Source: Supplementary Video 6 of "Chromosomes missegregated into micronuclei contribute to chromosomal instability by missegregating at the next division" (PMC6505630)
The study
The authors induce micronuclei containing whole chromosomes in PtK1 cells by a 3 h STLC treatment and washout, which produces lagging chromosomes. About a day later they film micronucleated cells through the next mitosis.

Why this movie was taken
The cells stably express histone H2B fused to photoactivatable GFP, so chosen chromatin can be made fluorescent. In this late prophase cell, the chromatin in the micronucleus and a small region of the main nucleus (about one chromosome, as an internal control) were both photoactivated. The frames do not label which spot is which. Left: phase contrast. Middle: GFP fluorescence (activated H2B). Right: overlay, phase contrast in red and GFP in green. Images every 5 min with a 60x objective; the printed clock runs from 0 to 85 min. Scale bar shown; its length is not given in the text available.

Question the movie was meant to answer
How does each of the two marked pieces of chromatin behave through mitosis, and where is each at the end?

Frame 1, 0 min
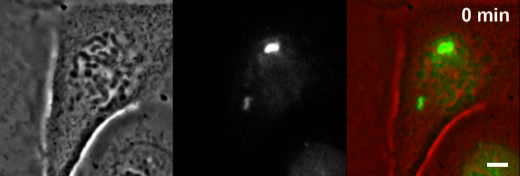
This PtK1 cell, a rat-kangaroo kidney cell with few, large chromosomes that stays flat through division, is in late prophase. Its chromatin has condensed into separate dark threads in phase contrast, still gathered in a roughly round nuclear territory, with no spindle alignment yet. The neighbouring cell keeps a smooth interphase nucleus.

Normally, nuclear envelope breakdown lets spindle microtubules capture kinetochores. Chromosomes then biorient and congress, and sister chromatids part once the checkpoint is satisfied. A micronucleus holds a chromosome that lagged in an earlier division and was wrapped in its own envelope. In other cells such envelopes are often defective, with impaired import, replication and repair, so the chromosome may condense late, be damaged or build a poor kinetochore. The experiment asks whether it can rejoin the spindle and where it ends up, compared with a chromosome-sized piece of the main nucleus.

Photoactivated H2B marks two pieces. The brighter, larger one lies within the upper part of the main chromatin mass, so it is probably the control. The dimmer, compact rod sits just outside the lower edge of that mass, so it is probably the micronucleus. Its rod shape suggests that its chromatin is already condensed, though whether its envelope is intact cannot be seen.

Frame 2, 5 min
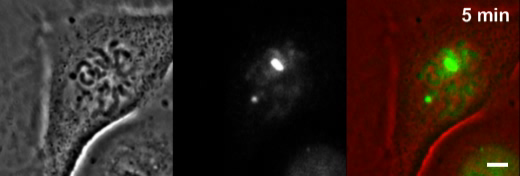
The cell has probably passed nuclear envelope breakdown and entered prometaphase. The tangled prophase threads have become distinct, thicker chromosomes, several curved or pointing outward around a clearer centre. Such a rosette-like layout is typical when microtubules engage kinetochores and chromosome arms trail outward, but neither the envelope nor the spindle is labelled.

Both marked pieces have moved inward relative to the cell. The probable control has left the upper edge to lie among the chromosomes as a compact oval, as expected if its chromosome is being pulled or carried along as the set reorganises. The probable micronuclear chromatin has shifted toward the main set but remains at its margin, and its rod now appears as a small round dot. It may have compacted further, or the rod may have turned end-on. Its movement could mean microtubule capture, or passive transport, perhaps still inside its own envelope; one step cannot separate these.

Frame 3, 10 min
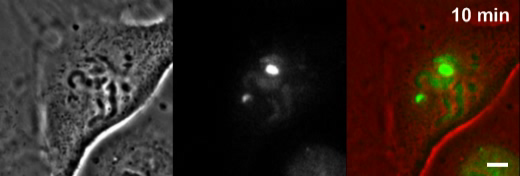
The cell is in prometaphase and a spindle is probably organising its chromosomes. The rosette has given way to a less regular array, in which two or more long chromosomes now lie roughly parallel near the middle while a hooked one on one side and short dark pieces on the other remain apart. This would fit the start of congression, with some kinetochores bioriented and others still attached to one pole or unattached, though no complete metaphase plate is visible yet.

The probable control stays compact and lies among the main chromosomes. The probable micronuclear chromatin is still at the margin on the hooked chromosome's side, and now coincides with a small, V-shaped dark body of its own. It has moved back outward while the control moved inward, so it has not joined the main set. It is no longer a round dot but a short, uneven wedge with undiminished signal, which favours a condensed body that had turned over steady further compaction. Whether it has a working kinetochore attachment remains open.

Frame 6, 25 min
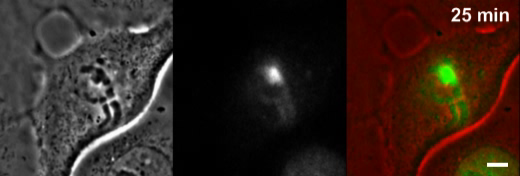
The chromosomes are congressing towards a metaphase plate. Scattered at 10 min, they now form a continuous oblique band, with two long arms side by side at one end and one arm still looping out to the side. Most of the small, separate dark pieces on the far side have gone, probably drawn in as their kinetochores bioriented, but one small dark body with weak H2B signal still lies off the band there. It may be an unaligned chromosome or the end of one. No sister chromatids have parted.

The probable control has joined this band near its upper end, as expected for a chromosome with working attachments. Its signal is broader and softer now, perhaps from a change in focus or orientation.

The probable micronuclear chromatin was lost as a separate spot between 10 and 15 min. Bleaching is unlikely because the control stayed bright. It may have left the focal plane or moved beside the control. Signal around the control was about a tenth higher at 20 min than at 15 min, which would fit the second, but the control is too bright to measure reliably. Its absence is therefore not evidence that it congressed, and which mark is which remains unproven.

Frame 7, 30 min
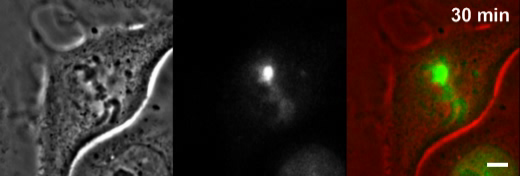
The cell is still aligning its chromosomes, and sister chromatids have not visibly parted. The oblique band persists, but the arm that looped out to its side is no longer distinct, so it may have been drawn towards the plate or tilted out of focus. The two long arms at one end now curve together into a hook. Trailing arms like these are common in PtK1 cells, whose long chromosomes are held at the plate only by their kinetochores. The small dark body with weak H2B signal is still off the band on the far side, so alignment may not be complete.

The probable control stays at the same end of the band and is again compact and bright, so its softening at 25 min was probably a change in focus or orientation rather than loss of chromatin.

The faint haze follows the band and its long arms, so it is weak H2B-GFP signal on the unmarked chromosomes. No second bright mark has reappeared, and the far-side body is much too dim to be the mark in focus, so the fate of the micronuclear piece remains open.

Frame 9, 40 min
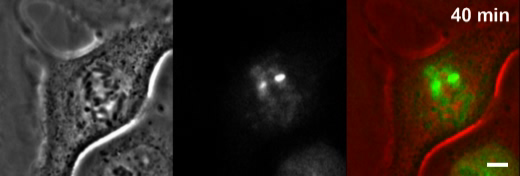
The cell has entered anaphase. The chromosomes still formed one oblique band at 35 min, so cohesion between sisters was probably cut within the last 5 min, when the checkpoint was satisfied and separase became active. The band has now opened into two sets across a clearer gap, with many chromatid arms lying along the separation axis, as expected when kinetochores lead toward the poles and arms trail. The weak H2B signal has spread and divided along with them.

The single bright mark has become two, one on each side of the gap. The simplest reading is that the control's sister chromatids have separated normally, each keeping its activated H2B. The two are unequal, however: one is compact and bright, the other dimmer with a faint extension. Focus or orientation could explain this, but so could micronuclear chromatin that had lain beside the control. No separate third bright mark is visible, so the micronuclear chromosome's fate remains unresolved.

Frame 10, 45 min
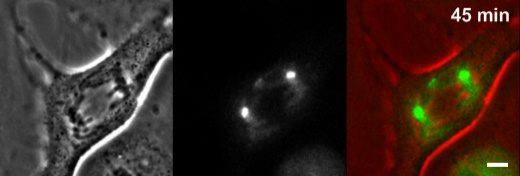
The cell is deep in anaphase, with its sister chromatids pulled well apart. The gap between the two marks has roughly tripled in 5 min, and the chromatin now forms two sets around a chromosome-poor midzone. Kinetochore-fibre shortening and spindle elongation probably both contribute. No furrow is evident yet.

The two bright marks are now similarly compact and bright, each at the same end of its own set. This strengthens the reading that they are the control's sisters, segregating evenly, and makes focus or orientation the likelier cause of their inequality at 40 min, although micronuclear chromatin leaving the control's side could have contributed.

A dimmer, elongated, slightly double piece of chromatin lies midway between the sets, at the spindle's margin near the neighbouring cell. It has not followed either set, and it is brighter than the unmarked chromosomes. No clear precursor can be picked out at 40 min, when it may have lain among the chromatin around the dimmer mark. It is probably lagging micronuclear chromatin, perhaps with weak or merotelic attachments. However, faint signal runs from it toward both sets, most clearly along dark strands to the upper one, so a trailing arm or bridge of a main chromosome remains possible.

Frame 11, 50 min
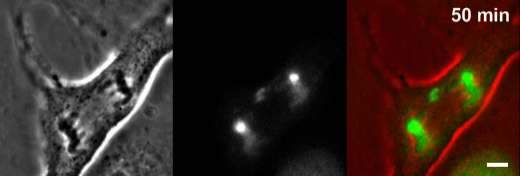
The cell is in late anaphase, and its sister chromatid sets are still moving apart, but more slowly. The gap between the control's sisters has grown by about a quarter in 5 min. Each set has drawn its trailing arms in and become a dense dark bar across the spindle axis, with a bright control sister at the same end of each. Spindle elongation probably now contributes more than kinetochore-fibre shortening, though microtubules are not labelled. No furrow is evident.

The dimmer piece of chromatin is still almost exactly midway between the sets and matches a dark body in phase contrast. Its total signal is about that of the dimmer mark at 10 min, which strengthens the reading of lagging micronuclear chromatin. The faint signal toward the lower set has thinned away, but a weak line still leads to the upper set, where a dark arm trails toward the piece. It may thus be linked to that set, or merely lie in line with its arm. Its two-lobed shape could be a pair of sister chromatids or one bent chromatid. Staying midway would fit balanced merotelic pulling or no effective attachment.

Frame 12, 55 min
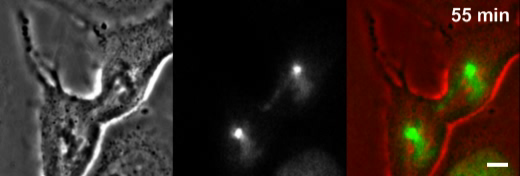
The cell has begun cytokinesis. Between 50 and 55 min its edges folded inward from both sides midway between the chromosome sets, roughly halving the cell's width there. This is expected when midzone signals activate RhoA and a contractile actomyosin ring, though neither is labelled. The control's sisters moved apart by less than a fifth more, so poleward separation is slowing. The dark chromosome bars have become less sharp, perhaps with early telophase decondensation or a change in focus.

The lagging chromatin is no longer a two-lobed body. A thin, faint strand now runs from the set nearer the upper end of the cell to a small dim spot in the furrow region. The strand and spot together hold much of the signal the compact piece had at 50 min, so a stretched micronuclear chromosome fits well. Part of the strand follows a dark arm of the upper set, so a trailing arm may contribute. One end is probably held near the cleavage plane, or simply trails, while the rest is drawn toward that set. No matching strand reaches the other set, so a bridge joining both is unlikely. The furrow could trap or displace the piece; neither is visible yet.

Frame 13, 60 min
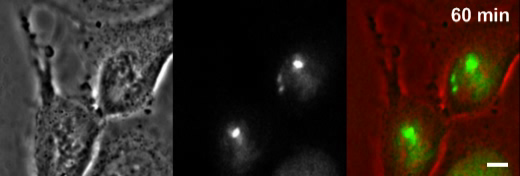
The cell has nearly finished cytokinesis. Its furrow has narrowed from a broad neck to a pinched junction between two daughters, as expected when the contractile ring compacts the midzone, though a remaining bridge or midbody cannot be resolved. The control's sisters moved apart by less than a tenth more, so segregation is almost over, with one sister in each daughter.

The lagging chromatin has escaped the furrow into the upper daughter. The thin strand has become two small, brighter spots along that daughter's chromatin margin, and no comparable extra mark is visible in the other daughter or at the junction. Release of its held end and recoil, or late poleward pulling, could explain this. The spots outshine the weakly labelled main chromatin, and together hold about as much signal as the dimmer mark did before it was lost, which favours activated micronuclear chromatin over an unmarked trailing arm. They could be two unseparated sisters, fragments, or one folded chromatid. Whether they will join the main nucleus or form a new micronucleus is still open.

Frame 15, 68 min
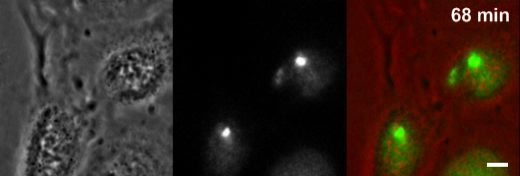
The daughters are in telophase to early G1, respreading and probably rebuilding nuclei. Their bright, rounded edges at the furrow have faded as they flatten, as expected when mitotic cortical tension falls and adhesion returns. The weak main-chromatin signal has become a smoother, rounded haze in each daughter, consistent with decondensation. The control's sisters remain compact within these masses, and their further separation, about a tenth, probably reflects spreading of the daughters rather than spindle forces.

In the upper daughter, the lagging chromatin is still two distinct spots at 64 min, then blurs by 68 min into one dimmer, elongated body. The control sister beside it broadens at the same time and the laggard's total signal is unchanged, so this is probably a change in focus rather than decondensation. It has not moved closer to the control sister, and a darker gap separates it from most of the main chromatin. This favours a separate envelope and a new micronucleus over rejoining, but neither envelope is labelled, and a thin connection or nuclear lobe remains possible.

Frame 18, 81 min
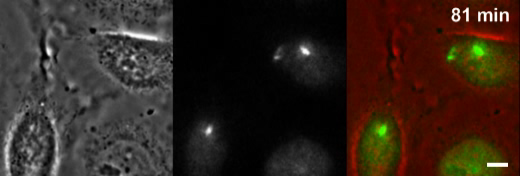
The daughters are in late telophase or early G1, moving apart and rebuilding nuclei. The distance between the control's sisters has grown by about a fifth since 68 min, probably because the daughters are migrating, since the spindle's work should be done. The lower daughter gained a bright phase rim along its sides from 76 min, so its edges have steepened and its flattening is not steady. The daughters' main chromatin signal now fills smoother ovals. Each control sister remains a compact patch near its nuclear edge, as expected if H2B exchanges slowly and the chromosome keeps its own territory.

The lagging chromatin was sharply two-lobed again at 69 min and so still compact. It then stays uneven, with one bright end and a dimmer tail curving along the upper daughter's nucleus, and comes no closer to the control. The gap beside it is now less clear, as faint H2B haze reaches nearly to it. This weakens the case for a clearly separate micronucleus: it could be a micronucleus pressed against the main nucleus, or a lobe of it. The other daughter shows no extra mark and the laggard has kept its signal, so the segregation of this piece looks unequal.

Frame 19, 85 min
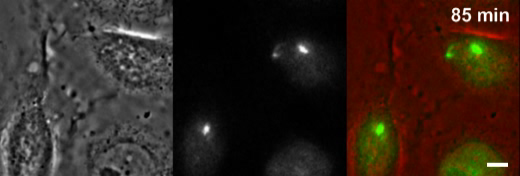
The daughters are settling into early G1, and chromosome positions have barely changed. The control's sisters are no farther apart than at 81 min, so the daughters' separation has paused. The bright phase rim along the lower daughter's sides has weakened and broken up, as expected if it is flattening again.

In the upper daughter, the lagging chromatin keeps its distance from the control but is now a thinner arc with one bright end. It may be partly decondensing or lining one side of a small, rounded compartment, though a slight tilt or focus change could do the same. A re-formed micronucleus pressed against the main nucleus is probable, but a nuclear lobe is not excluded.

At the end, the probable control has one sister in each daughter. The probable micronuclear chromatin lagged and is visible in only one daughter, at its nuclear edge. Its total signal is still about that of the dimmer mark at 0 to 10 min, as expected if all of that chromatin, including both chromatids if it had replicated, went there. That identity remains inferred, because this piece was last seen as a separate spot at 10 min and was not followed until a laggard appeared at 45 min.

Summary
A mitotic cell sends one copy of each chromosome to each daughter by attaching sister kinetochores to opposite poles, then cutting the cohesion between them. This PtK1 cell was in late prophase at 0 min, with a bright mark in the main chromatin (probably the control) and a dimmer one just outside it (probably the micronucleus). It probably entered prometaphase by 5 min, and its chromosomes formed an oblique band by 25 min, with one small, weakly labelled dark body still off it until 35 min. The control joined the band, while the dimmer mark, last separate at 10 min, was lost from view by 15 min.

Anaphase began between 35 and 40 min, and the control's sisters separated evenly. At 45 to 50 min a dimmer piece lagged between the sets. The furrow formed by 55 min and was nearly closed by 60 min, when the lagging chromatin had been drawn into the upper daughter as two small spots. The daughters then spread and rebuilt nuclei. By 85 min the laggard was an arc at the upper daughter's nuclear edge.

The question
The movie answers this largely, with identity inferred. The control behaves clearly: it congresses by 25 min, splits by 40 min, separates symmetrically at 45 min and ends with one compact sister in each daughter at 60 and 85 min. The probable micronuclear chromatin lags at 45 to 50 min. From 60 to 85 min it is visible only in the upper daughter, apart from the control sister, with about the same total signal as the dimmer mark at 0 to 10 min. This suggests missegregation of all of that chromatin, so of both chromatids if it had replicated, and probably a new micronucleus. The authors' caption reads the movie the same way.

Three points stay open. The spots are identified by position and signal, the micronuclear piece was not followed between 10 and 45 min, and without an envelope marker a nuclear lobe cannot be excluded.

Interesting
First, anaphase began about 30 to 40 min after probable nuclear envelope breakdown, although one piece then lagged. Its kinetochores may have been merotelically attached, which the checkpoint tolerates, or may have signalled weakly. In human cells, chromatids from micronuclei recruit little Mad1, and cells that misalign them show near-normal mitotic timing (PMC6051344). The timing is sound, the cause here a guess. Imaging Mad1 or Mad2 with a kinetochore marker would separate these.

Second, the laggard stayed midway at 50 min, with a faint line only to the upper set, probably stretched along that side at 55 min and was wholly in one daughter by 60 min. Attachment to one pole may have won as opposing fibres detached, or the furrow may have pushed it. In the authors' other marked cell, a lagging micronuclear chromosome is likewise drawn into one daughter trailing a strand. I am fairly sure of the movement, not the force. Labelled microtubules and kinetochores, with furrow inhibition, would test it.

Third, the laggard stays dimmer than a single control sister, even at 85 min. The micronuclear mark was already much dimmer than the control at 0 min and the laggard's signal stays near that level, so no loss during mitosis is needed to explain it. It could be a smaller chromosome, under-replicated or histone-poor chromatin, or simply less activated. Confidence is low. DNA staining, EdU labelling and chromosome-specific FISH in the same cell could distinguish these.

